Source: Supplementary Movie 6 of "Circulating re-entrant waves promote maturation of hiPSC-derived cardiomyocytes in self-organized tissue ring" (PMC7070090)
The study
The authors plate cardiomyocytes derived from human induced pluripotent stem cells (line 253G1) around a central pillar in a culture well, where they gather into a ring of tissue. They study how electrical activity travels around such rings and how it relates to the state of the cells.

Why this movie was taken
It tests the effect of rapid electrical point stimulation on a ring at day 14 of culture. The ring chosen was classed as having no re-entrant wave, meaning no activation that keeps circling the closed loop. The cells carry the calcium sensor GCaMP3 (green, brighter when calcium rises). Single panel, fluorescence only; text captions appear over the image at times. The paper's general method for such recordings is 30 frames per second, but the playback speed, pacing rate and ring size are not stated for this movie, and there is no printed clock or scale bar.

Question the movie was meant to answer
What does electrical pacing do to the pattern of calcium activity around the ring?

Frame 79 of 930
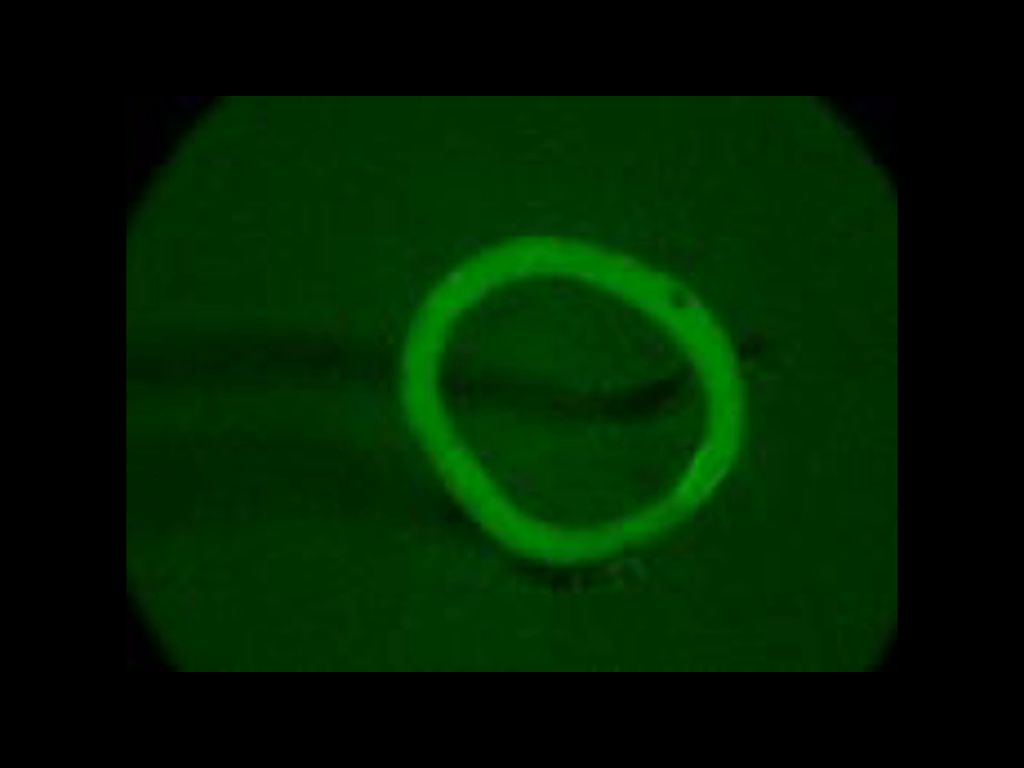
The cardiomyocytes have assembled into one closed band of tissue, an unbroken loop on which an activation could in principle return to its starting point. In heart muscle generally, an action potential opens L-type calcium channels, the entering calcium triggers release from the sarcoplasmic reticulum, and the rise in calcium drives contraction; gap junctions pass the depolarisation to neighbouring cells. GCaMP3 reports the calcium step, so it follows the electrical wave with some lag. iPSC-derived cardiomyocytes usually beat spontaneously. A beat starting at one site of a ring normally sends two fronts in opposite directions, which collide and die in refractory tissue. Rapid point pacing tests whether one direction can be blocked while the other conducts. The surviving front could then keep circling, provided the loop is longer than the stretch of tissue still refractory behind it.

At this moment GCaMP3 signal is nearly even around the whole ring, with no bright arc marking a wavefront. The cells are probably at resting calcium between beats, the even glow being baseline sensor fluorescence, though a single frame cannot exclude a ring-wide, near-synchronous transient. The dark, blurred streak crossing the ring is probably the electrode or its shadow; whether pacing has begun cannot be judged yet.

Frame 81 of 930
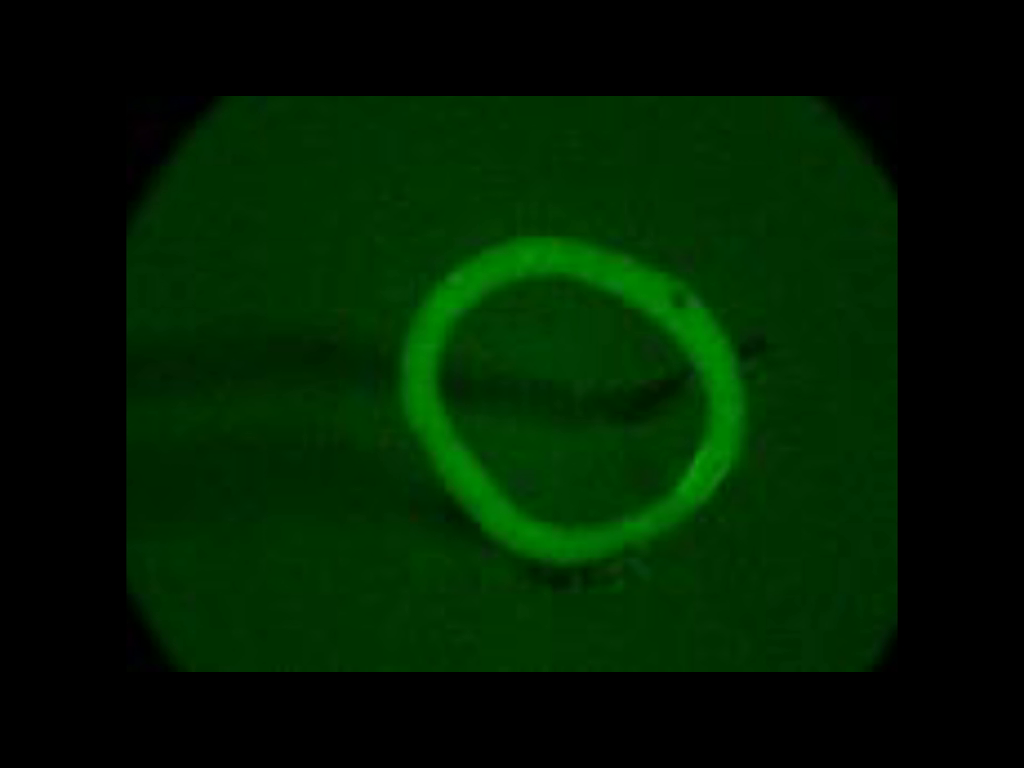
The ring's cardiomyocytes are finishing the decay of an earlier calcium transient and show no new release. GCaMP3 signal falls very slightly in every part of the loop, by the same small step throughout, so no front is seen entering, leaving or circling the tissue. The band also keeps its outline, with no clear sign of contraction.

This fits late diastole, with calcium being pumped back into the sarcoplasmic reticulum and extruded by sodium-calcium exchange. Part of the slow fall may belong to the sensor: GCaMP3 releases calcium with a half-time of about 130 ms at 37 °C and its signal decayed over some 220 ms in beating neonatal heart cells [PMC4630588]. If playback is near the general 30 frames per second, two frames span only about 70 ms, so a small fall is all that could be expected. There is still no sign of a captured paced beat.

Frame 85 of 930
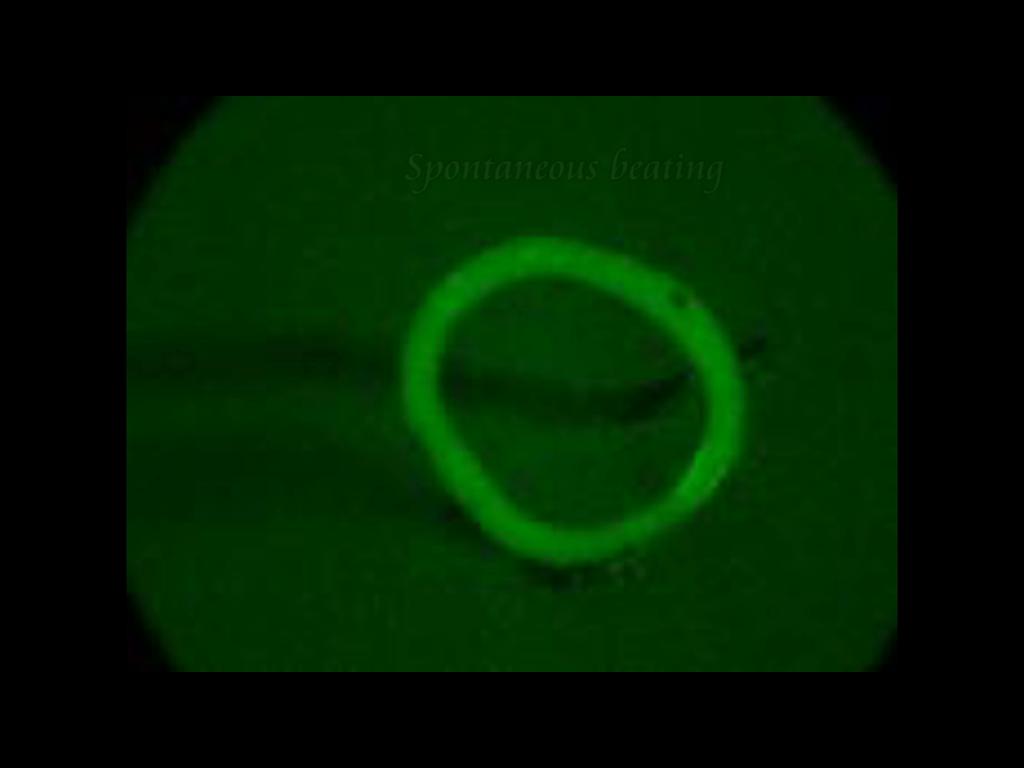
The ring is under its own pacemaker control here: a caption reading "Spontaneous beating" fades in, so this stretch is the unpaced baseline and the electrode is probably in place but not yet driving the tissue. The cardiomyocytes do not fire a new beat in these four frames. GCaMP3 signal goes on falling gently all around the loop, as the previous transient clears, and no front travels along any arc.

A low that the whole ring shares is what a loop without re-entry should show. A circulating wave would keep some segment activated at nearly all times, whereas spontaneous beats leave gaps while pacemaker-like cells slowly depolarise back to threshold. In immature iPSC-derived cardiomyocytes, that drift is usually attributed to funny current and weak inward-rectifier potassium current, the two changes built into a published model of such rings [PMC7031392]. The evidence is still thin: only a few frames are covered, and slow GCaMP3 kinetics could flatten the contrast of a fast wave. The interval is too short to reveal the beating rate or where beats begin.

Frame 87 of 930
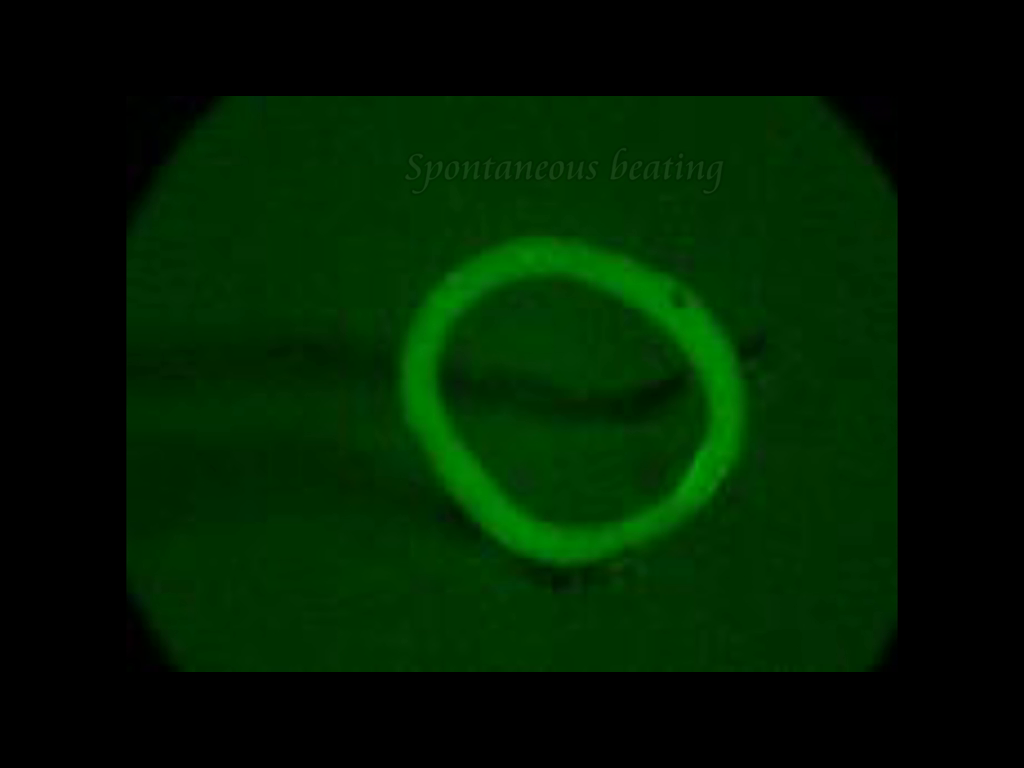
The next spontaneous beat is just starting, and it starts unevenly. GCaMP3 signal turns from falling to rising in the lower wall most clearly, and also in the lower left and right walls, while the top and upper left have not yet begun to climb. The rise is small but goes against the steady, ring-wide fall of the preceding frames, so it is probably the foot of a calcium transient. There is still no visible contraction.

Cells in or near the lower part of the ring are therefore probably the first to reach threshold, with the depolarisation then passing to neighbours through gap junctions. If so, the top, on the far side of the loop, should be recruited last, by fronts arriving up both sides. Two frames cannot separate a pacemaker site from the first region in which the signal becomes visible.

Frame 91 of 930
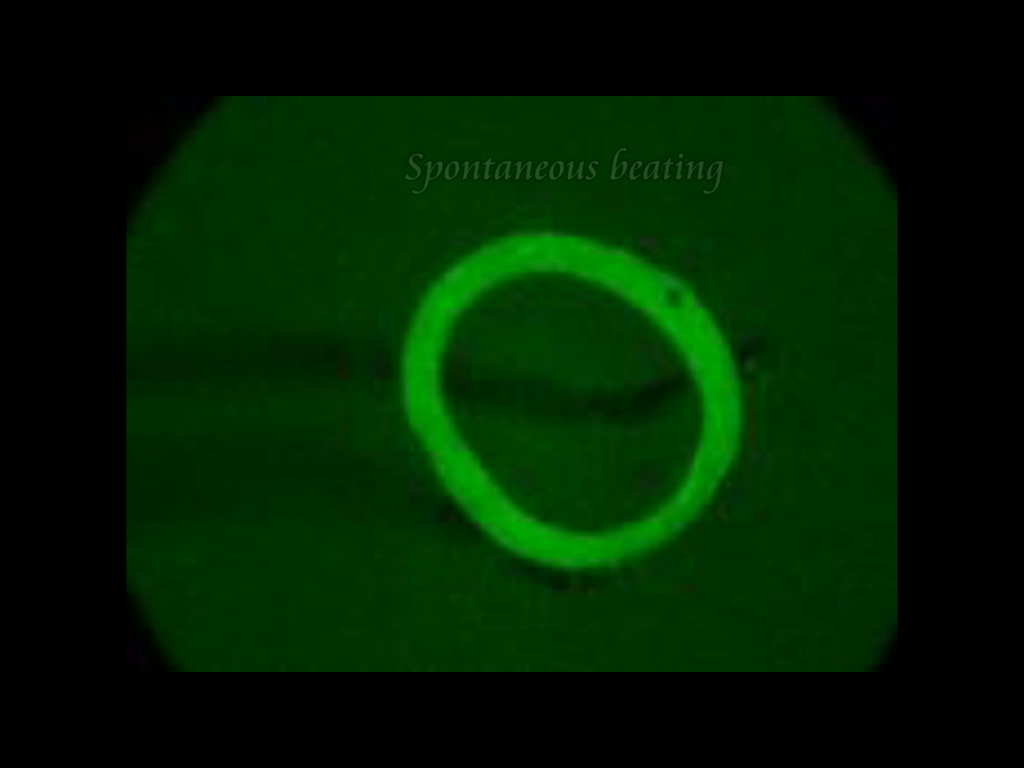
The ring's cardiomyocytes are now firing a spontaneous beat. GCaMP3 signal climbs all around the loop and is clearly brighter by frame 91. The likely source is calcium entry triggering release from the sarcoplasmic reticulum in cells recruited through gap junctions.

Recruitment is quick but not simultaneous: the lower, lower left and right walls reach half their rise together, and the top and upper left follow about one frame later. That order fits two fronts running up both sides from the lower part of the ring and meeting near the top, where they would annihilate in refractory tissue. No single front circles.

One short lower right segment hardly takes part: it was as bright as its neighbours before the beat but gains only about a third as much signal. It may hold fewer active cardiomyocytes, or damaged or overlying tissue; the movie does not say which. The stretch below it was dimmer before the beat too, yet brightens well.

The band also begins to deform: the loop narrows slightly along one axis and lengthens along the other, and the small dark spot in its wall shifts with it. This is probably contraction starting as calcium reaches the myofilaments.

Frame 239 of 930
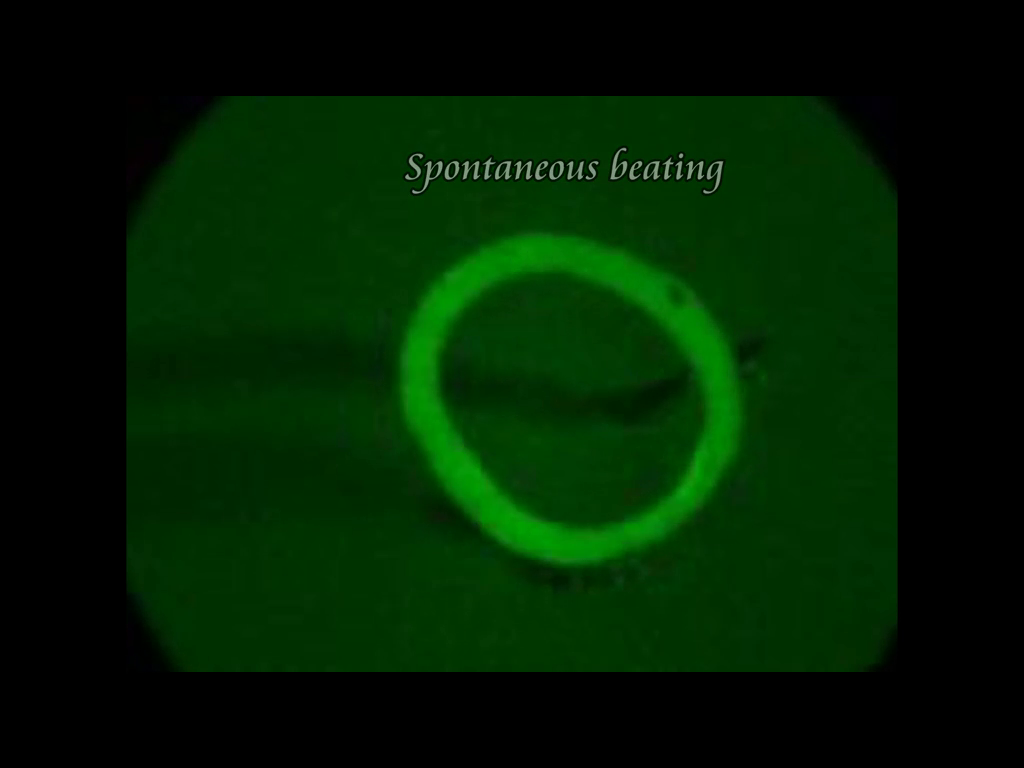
The ring is still beating spontaneously, about once every 25 frames (roughly 1.2 per second if playback is 30 frames per second), but the route of activation has changed. Each beat still falls to a low shared by the whole loop before the next one rises, so activity is not circling continuously.

In the first beats the lower wall and the right wall rose together and the upper left and top came last, as expected of two fronts meeting. From the beat near frame 163 onward the right wall is last, about 4 frames after the lower wall, and activation runs one way: lower wall, left, top, right. The current rise shows it, with the lower and lower left walls already bright while the right wall is still at its trough. Two neighbouring stretches now fire far apart in time, and the border between them is the weakly responding lower right segment.

Conduction through that segment has therefore probably failed or slowed greatly, before any caption announces stimulation. Marginal coupling there or disturbance by the electrode could explain it; neither is visible. The front dies on reaching the right wall, presumably because it cannot cross back.

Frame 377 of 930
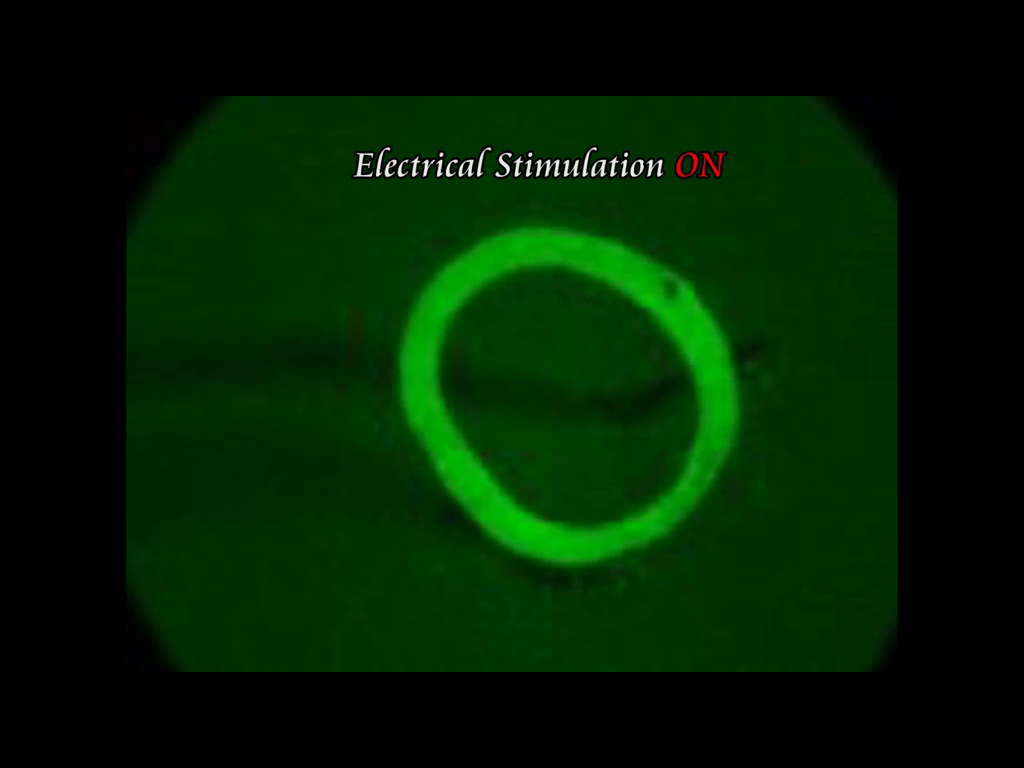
The ring is now under electrical stimulation, and its cardiomyocytes have switched abruptly to about twice their own rate: after the beat near frame 293 the next follows in 12 frames instead of 25, soon after the "ON" caption appears. Over the next few beats GCaMP3 signal climbs to a plateau whose troughs lie at about the peak level of spontaneous beats, with roughly two thirds of the former swing. Each activation probably arrives before pumps and exchangers have cleared the last calcium load; the slow sensor would exaggerate this merging.

The band no longer returns to its relaxed outline between beats, as incomplete relaxation of the myofilaments would explain, yet it sways visibly every cycle as different walls contract in turn.

Activation keeps the one-way order already present before stimulation: lower wall, left, top, then right. The lag from lower to right wall has grown to about 5.6 frames, nearly half the cycle, probably because conduction slows in incompletely recovered tissue. The lower left wall also lies beside one electrode lead, so paced fronts starting there would look the same. Neither capture of each stimulus nor a circulating wave is established; persistence after stimulation stops would be the key test.

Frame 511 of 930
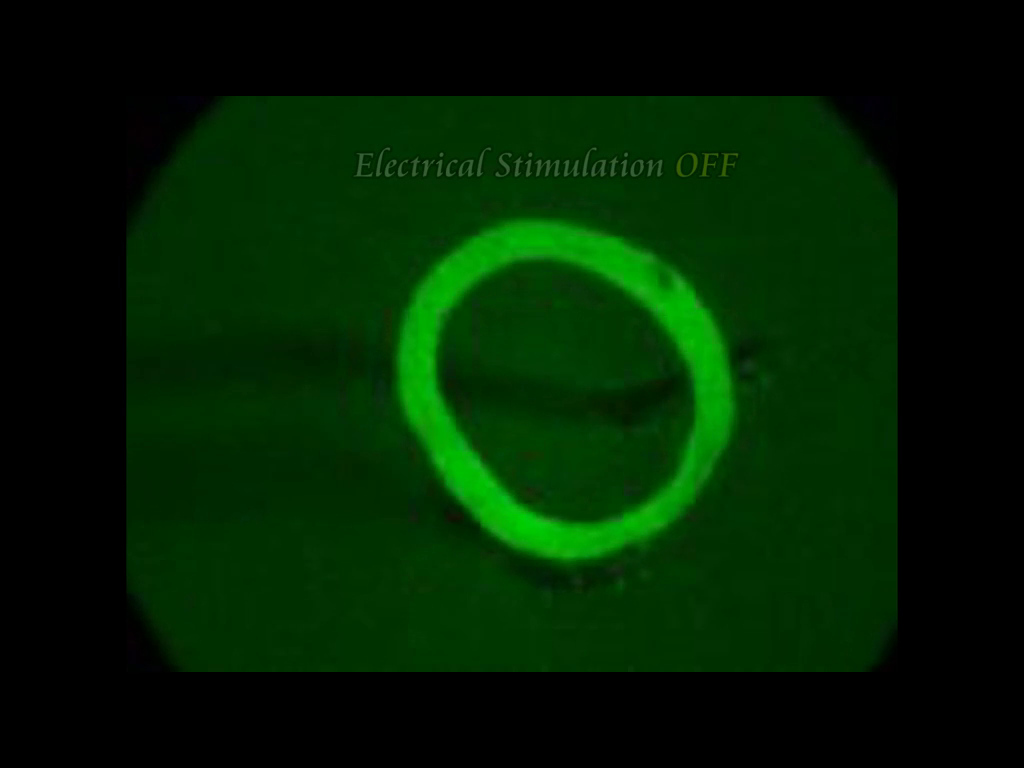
The ring's cardiomyocytes keep their fast rhythm as the "Electrical Stimulation OFF" caption fades in from about frame 503: the interval does not pause, jump or reset, and there is no return to the low trough of spontaneous beating. While the "ON" caption was still showing, the interval had already drifted from about 12.5 to 12 frames. Constant-rate pulses capturing every beat should hold it fixed, so the tissue may already have been running on its own, though pulse times are not shown.

In each cycle GCaMP3 signal rises in the lower and lower left walls, then the left, the top and the right, the right following the lower wall by about 6 frames, half a cycle. Spontaneous beats had the same order before pacing, so it cannot by itself show re-entry. What is new is that the right wall peaks while the lower wall is at its low, leaving some part of the loop active at all times.

The band stays tonically distorted, probably from tension only partly released, and from about frame 475 it also starts shifting sideways in the well, before the caption changes.

Continued activity without pulses would favour self-sustaining re-entry, but residual calcium or a rapid focus could look similar, so many more cycles are needed.

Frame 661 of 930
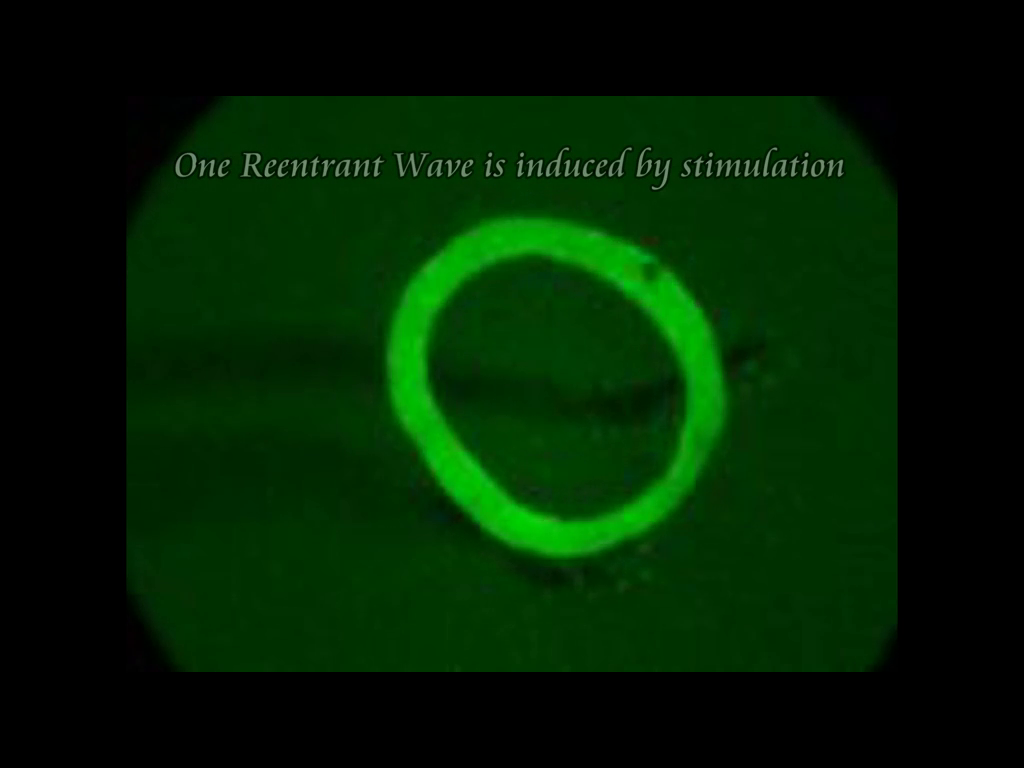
The ring's cardiomyocytes are still in the fast rhythm about 150 frames after the "OFF" caption, some 13 cycles, so their activity no longer seems to need external pulses. It is quickening slowly, from about 12 to 11 frames per cycle, more than twice the spontaneous rate. GCaMP3 signal rises in order from the lower wall through the left and top to the right, and no ring-wide trough occurs. The lag to the right wall has grown to about 7 frames, some 60% of the cycle, so activation is spread more evenly around the loop.

This persistence weakens the residual-calcium explanation and supports the authors' caption of one re-entrant wave: a lone front with no opposing partner, re-exciting cells once they recover. Conduction was already one-way in the spontaneous beats, so pacing need not have created the block; it probably let a front finally get through the lower right segment. The crossing itself is not resolved, because the whole lower wall lights up almost at once. A rapid focus there, beside a blocked segment, is not excluded.

The ring has meanwhile shifted within the well by about 5% of its diameter, while the electrode leads stay put.

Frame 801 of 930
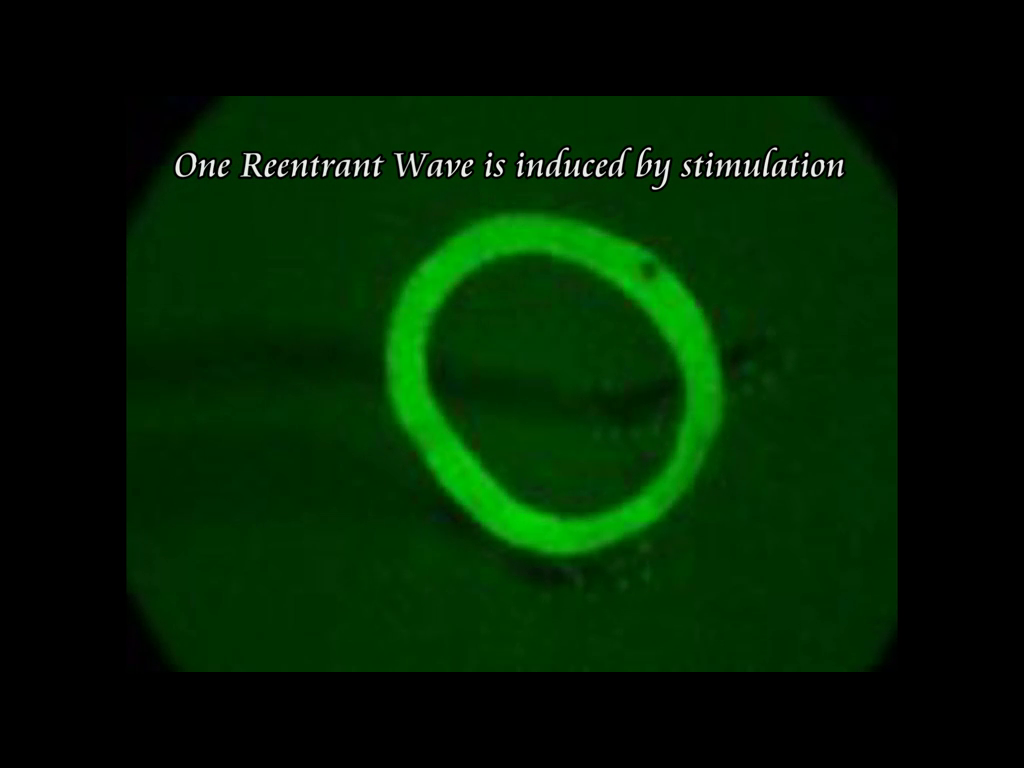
The ring's cardiomyocytes still sustain the fast rhythm about 26 cycles after the "OFF" caption, and it goes on quickening, from about 11.1 to 10.4 frames per cycle. The order is unchanged: lower and lower left walls, left, top, then right, with no shared trough. GCaMP3 averaged over the whole ring now hardly swings, although each segment still rises and falls clearly, so activation of one region offsets recovery of another, as a circulating wave requires.

Such persistence suggests that the front always meets recovered cells ahead of it, so the refractory stretch is probably shorter than the loop. Frequent activation would also reset slower pacemaker cells before they reach threshold, which may be why the original rhythm has not resumed.

The one-way order does not decide between re-entry and a focus, since unpaced beats spread the same way. Nor does the timing fit a simple loop neatly: the lag from lower to right wall lengthens to about 7 frames while the cycle shortens, so in a re-entrant circuit the remaining step across the lower right would have to be speeding up, to about 3.4 frames. A quickening focus beside a block would give the longer lag by rate-dependent slowing alone.

